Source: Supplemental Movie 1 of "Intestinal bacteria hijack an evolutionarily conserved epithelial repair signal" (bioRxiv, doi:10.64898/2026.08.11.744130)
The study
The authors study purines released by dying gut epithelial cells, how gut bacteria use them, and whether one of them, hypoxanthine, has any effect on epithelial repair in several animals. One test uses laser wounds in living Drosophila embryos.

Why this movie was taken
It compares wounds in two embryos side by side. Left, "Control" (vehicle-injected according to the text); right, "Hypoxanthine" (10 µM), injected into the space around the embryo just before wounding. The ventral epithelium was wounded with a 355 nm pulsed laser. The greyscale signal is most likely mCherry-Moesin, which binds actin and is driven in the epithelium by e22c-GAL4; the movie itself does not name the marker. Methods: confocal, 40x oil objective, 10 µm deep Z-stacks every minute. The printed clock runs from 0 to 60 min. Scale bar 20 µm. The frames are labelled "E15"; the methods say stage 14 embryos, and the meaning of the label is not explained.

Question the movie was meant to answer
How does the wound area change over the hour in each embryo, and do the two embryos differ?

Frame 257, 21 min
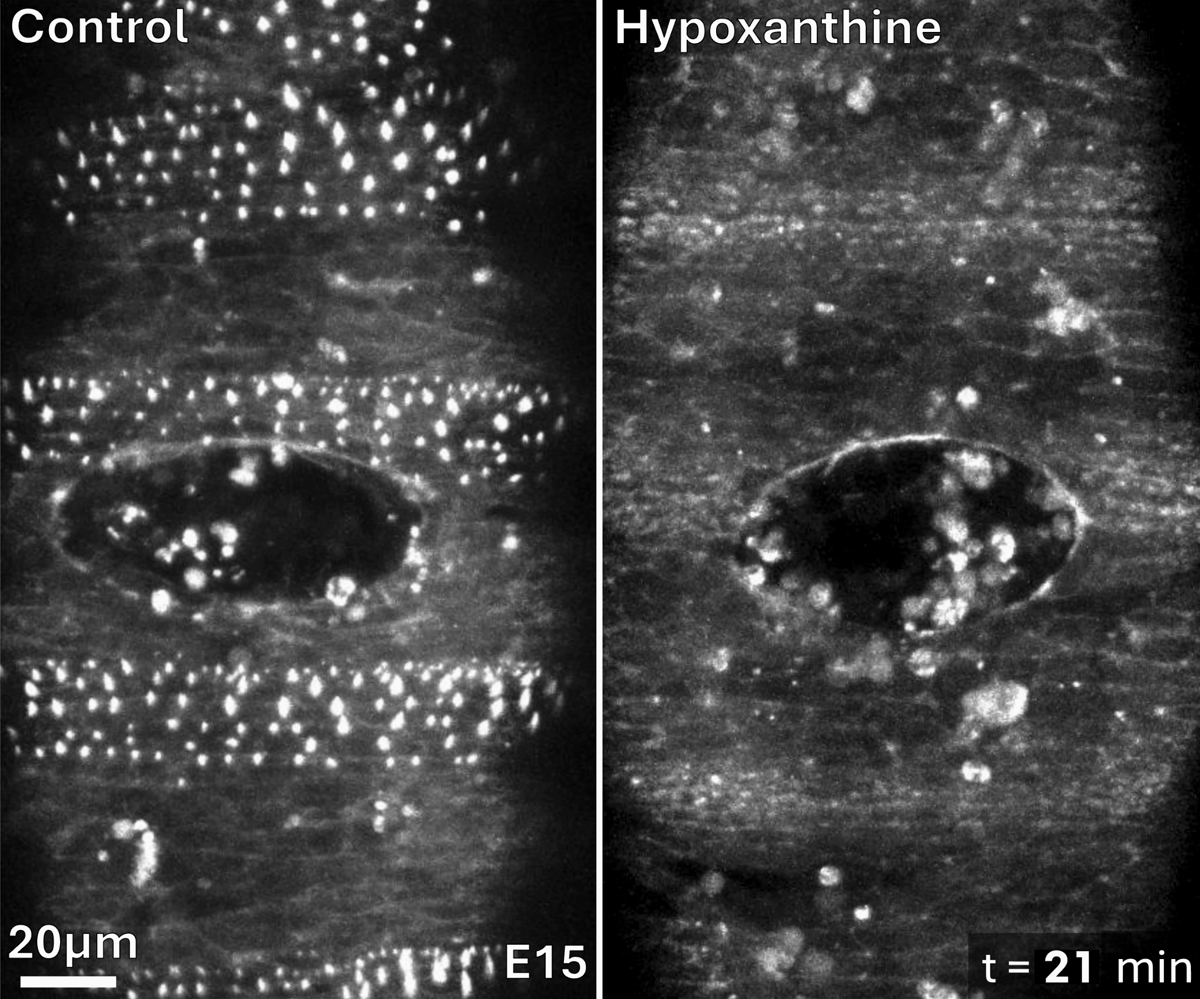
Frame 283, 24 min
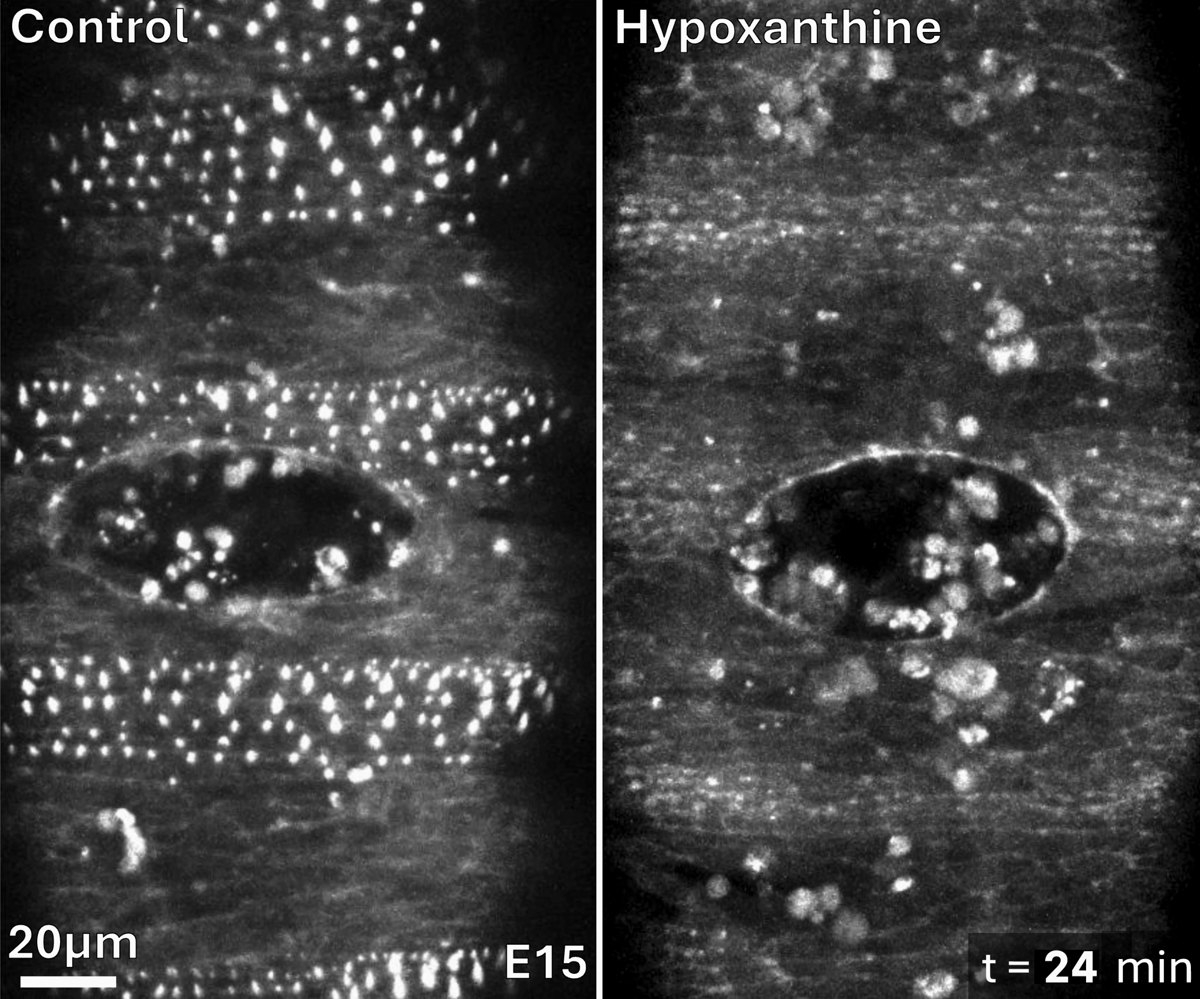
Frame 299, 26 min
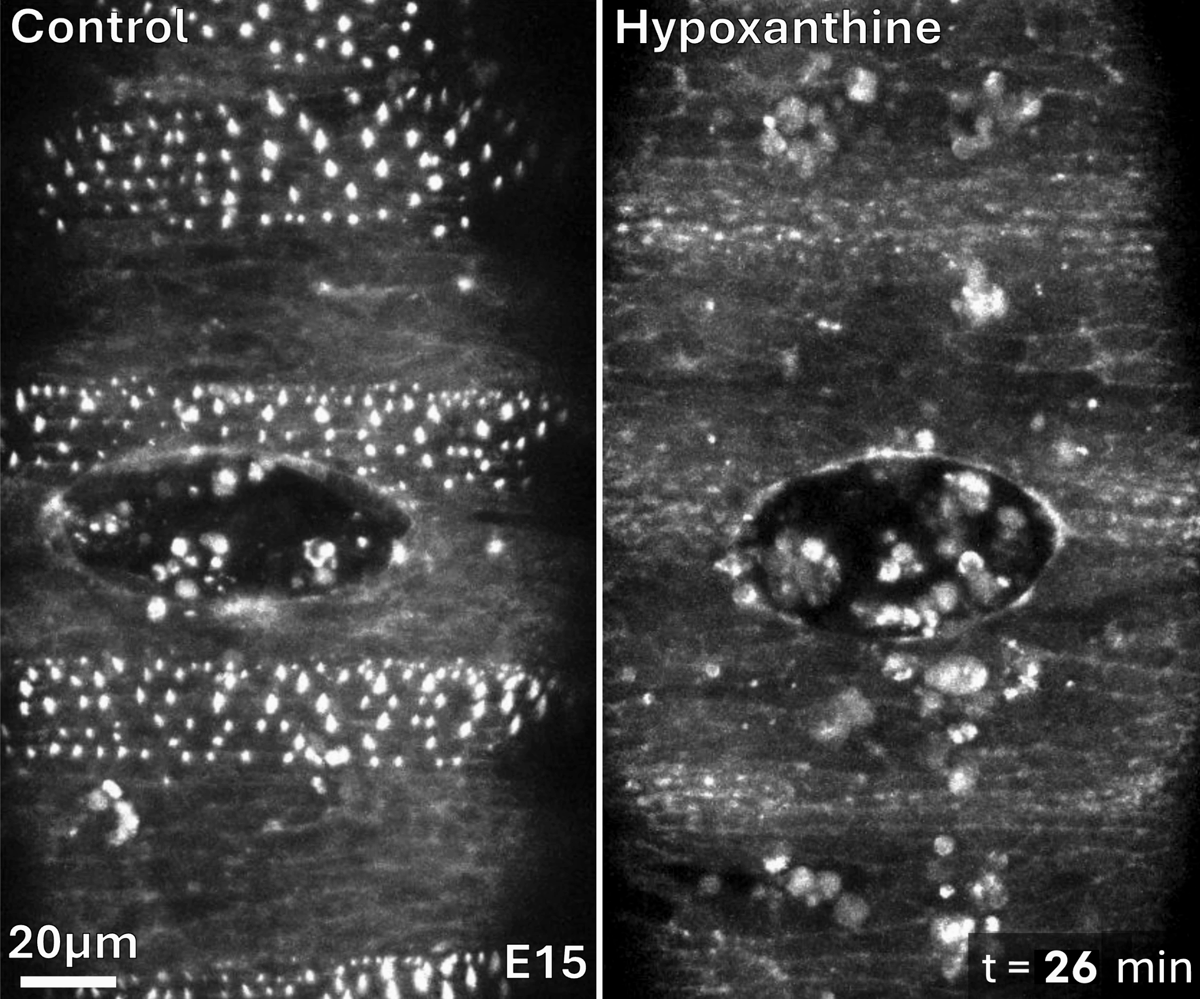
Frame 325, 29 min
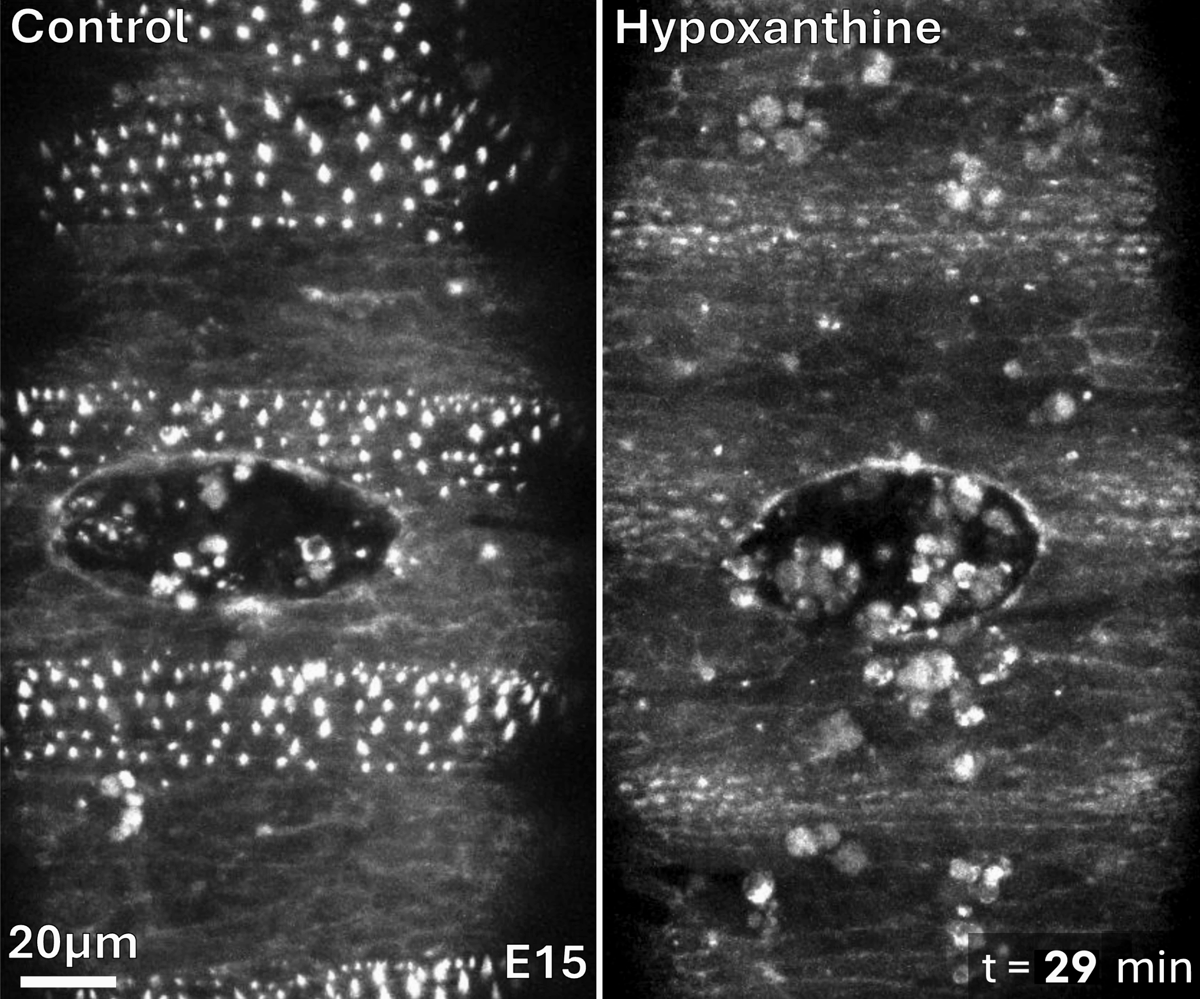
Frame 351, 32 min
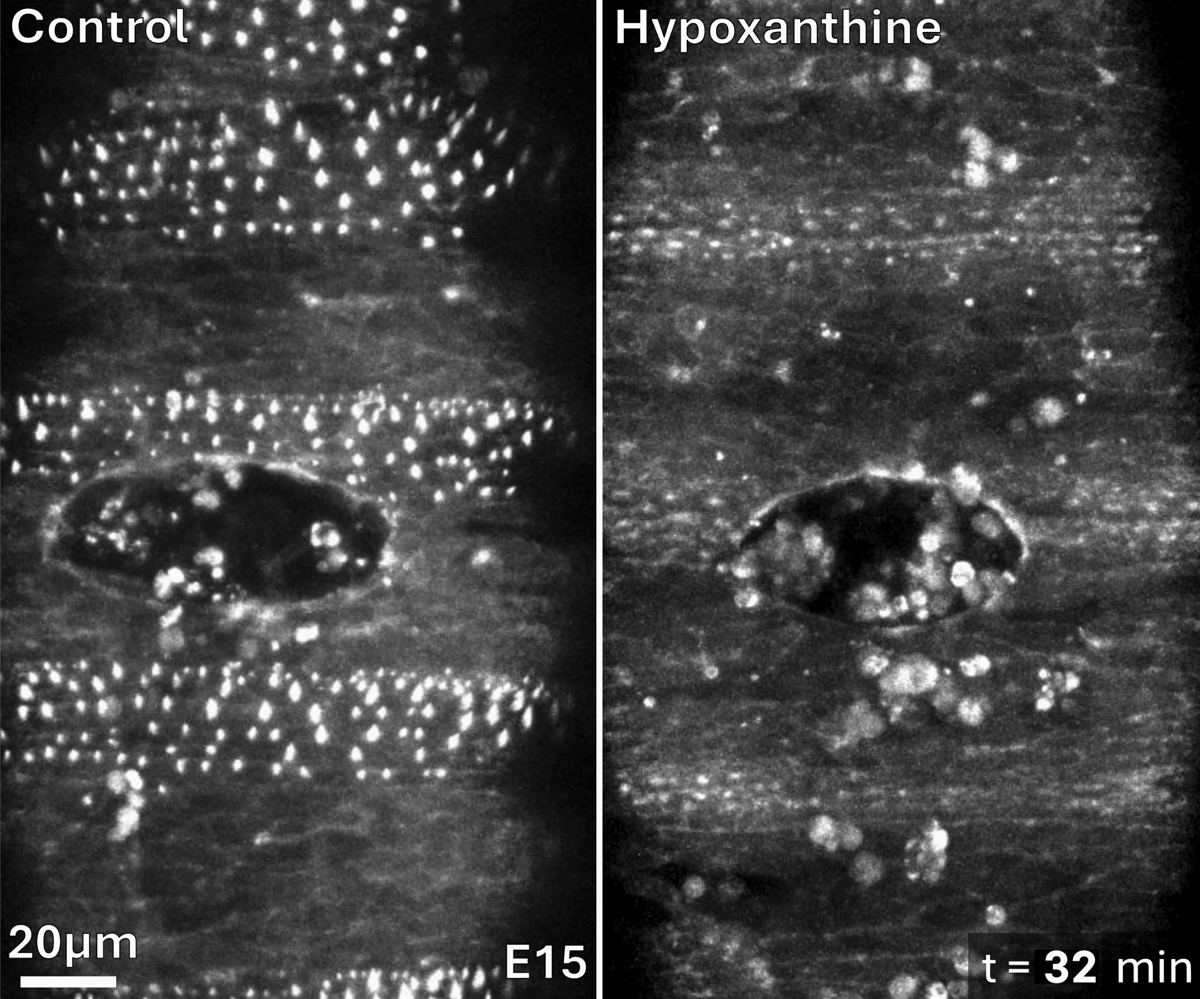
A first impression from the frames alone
Hypoxanthine wound shrinks at nearly constant edge speed and constant shape; the control mainly rounds up. Seen: from the note measurements, length plus width in the hypoxanthine wound falls about 1.6-1.8 µm/min in every interval from 21 to 60 min (112, 94, about 75, 60, 45 µm), and length/width stays near 1.8-2. The control goes from about 2.3-2.4 to about 1.8, because its length falls while its width holds. Inference: the hypoxanthine sheet advances at a fairly steady edge speed, so area loss slows only because the perimeter shrinks. The embryos may differ in closure mode as well as rate. A simple purse string would tend to round a wound, which fits the control shape better, although the control closes less.

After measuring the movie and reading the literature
Two unlike wounds end equally oval
In one fly embryo given hypoxanthine (1 of 1) an oval skin wound shrank about sixfold and stayed oval, while in one control (1 of 1) a longer wound shrank by about half and became less elongated; both reached the same length-to-width ratio of about 1.9, so a different closing mechanism is not shown.

First, the limits. There is 1 treated and 1 control embryo, no other movie, and no cell-outline or myosin marker, so a drug-specific closure mode cannot be tested here. The one shape comparison available speaks against it.

The first reader proposed that the hypoxanthine wound closes at nearly constant edge speed and constant shape, while the control mainly rounds up. I traced both rims by hand at eleven times and refined the traces on every exposure. From 21 to 60 min the treated wound falls from 2185 to 369 µm2 while length/width goes from 1.76 to 1.88. The control falls from 1862 to 997 µm2 and from 2.41 to 1.94, since length falls about five times faster than width. The authors' printed outlines of the same embryos agree in direction. The opposite shape trends are therefore real in this pair. Two measurements weaken the wording: the refined treated trace rises from 1.61 to 2.14, and refined edge speed varies more (0.41, 0.27, 0.32, 0.33 µm/min; control 0.23, 0.14, 0.17, 0.09). In the hand traces speed varies 1.4-fold in both wounds, so steadiness is not special to hypoxanthine. The treated rim is 2-3 times faster, with wide error.

The interpretation needs correcting. An oval advancing equally on all sides becomes longer in proportion: 2.86 for the treated wound and 3.12 for the control. A rim pulled only by its curvature would reach 1.10 and 1.62. Both wounds lie between. Constant shape thus means that the long axis shortens faster, not that the sheet advances uniformly. At matched fractional closure the wounds have the same ratio, 1.96 and 1.92, and they end at 1.91 and 1.95. They started differently and arrived at one shape, as one mixed or anisotropic process would give.

The pair is also unmatched. Denticle rows appear in the treated embryo during the hour but are bright in the control from the start, so the treated embryo is probably younger, an inference. The paper's means (n = 5 per arm) support faster closure; shape was not analysed. Read by eye, vehicle edge speed in those means increases with time.

The nearest known case is the mouse hindbrain neuropore, which stays elongated and shortens steadily through purse string plus crawling. In nearly the same fly assay, Piezo loss speeds closure and shifts cell rearrangement. What is left as new is one more instance. A useful test is to measure length and width in the authors' ten recordings, matched for denticle stage.

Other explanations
1. Hypoxanthine changes closure mode (for example, easier cell rearrangement). For: opposite shape trends; width closure 0.62 against 0.14 µm/min; Piezo loss in a near-identical assay speeds closure and changes the rearrangement axis. Against: same length/width at matched closure and at the end; 1 embryo each; age, start shape and position differ. About 10%.
2. Age and wound geometry explain the shape courses and perhaps part of the speed. For: checks. PMC12731943 says later stages heal more slowly, but its data compare embryo with larval disc, so it does not fix the size of an effect within stages 14-16. No matched pair to test it. About 45%, within the best explanation.
3. Same process, only faster with hypoxanthine. For: paper's Fig 4L, n = 5 per arm. My eye-reading: sqrt(area) is linear in treated (R2 0.997). Against: vehicle fits linear area better (0.997 against 0.986) and its sqrt(area) slope increases from 0.067 to 0.103, so mean vehicle edge speed is not constant. About 30%, within the best explanation.
4. Tracing artefact: blood cells hide the lower rim. For: scatter and late cuts. Against: jitter keeps the opposite trends; authors' outlines agree. About 8%.
Other causes about 7%. Stage drift cannot change length or width. Splicing was not tested beyond listing exposure changes.

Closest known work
Nearest: PMC8126771 (opened), mouse hindbrain neuropore. An oval gap stays elongated and shortens at a near-constant rate; modelled purse string lowers aspect ratio, crawling raises it, the combination maintains it. Same: shape-preserving steady closure and its mechanical reading. Differs: mouse neural tube, hours, no drug. Left as new here: only the instance, one treated fly wound.
PMC9616804 (opened): ventral laser wounds in stage 15 fly embryos; Piezo loss speeds closure and shifts intercalation toward A-P. Its 'wound ellipticity' is fit to an ellipse, not length/width. Same assay, no hypoxanthine.
PMC3994776 (opened): stage 14 fly ventral wounds; cells on different sides deform differently. No length/width course in the passages read.
PMC4510701 (opened): edge speed depends on curvature, weakly for crawling and strongly for purse string; MDCK and fly notum.
PMC12731943 (opened): embryo wounds about 6.2 µm2/min, larval disc 0.7. PMC13016479 (review, opened): cable and crawling are coordinated. PMC11519390 (opened): fly pupal wounds, distant. PMC11068357 (opened): no HGPRT activity in Drosophila; bears on the ATP explanation only.

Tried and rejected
First drift script failed, rewritten. Side-by-side speeds: raw treated right tip moves 170 px and left tip 27 px, but tissue on the right moves 74 px itself, so the asymmetry depends on the reference; not claimed. Choosing one closure law: treated sqrt(area) R2 0.992 and log(area) 0.988 do not separate, area is worse at 0.963; control laws do not separate. A search for a denticle-timing reference gave nothing usable. Changed on checking: I had called the control edge speed as steady as the treated; that holds for hand traces but not for the refined traces or the paper's vehicle mean. I had also cited stage-dependent healing too broadly.

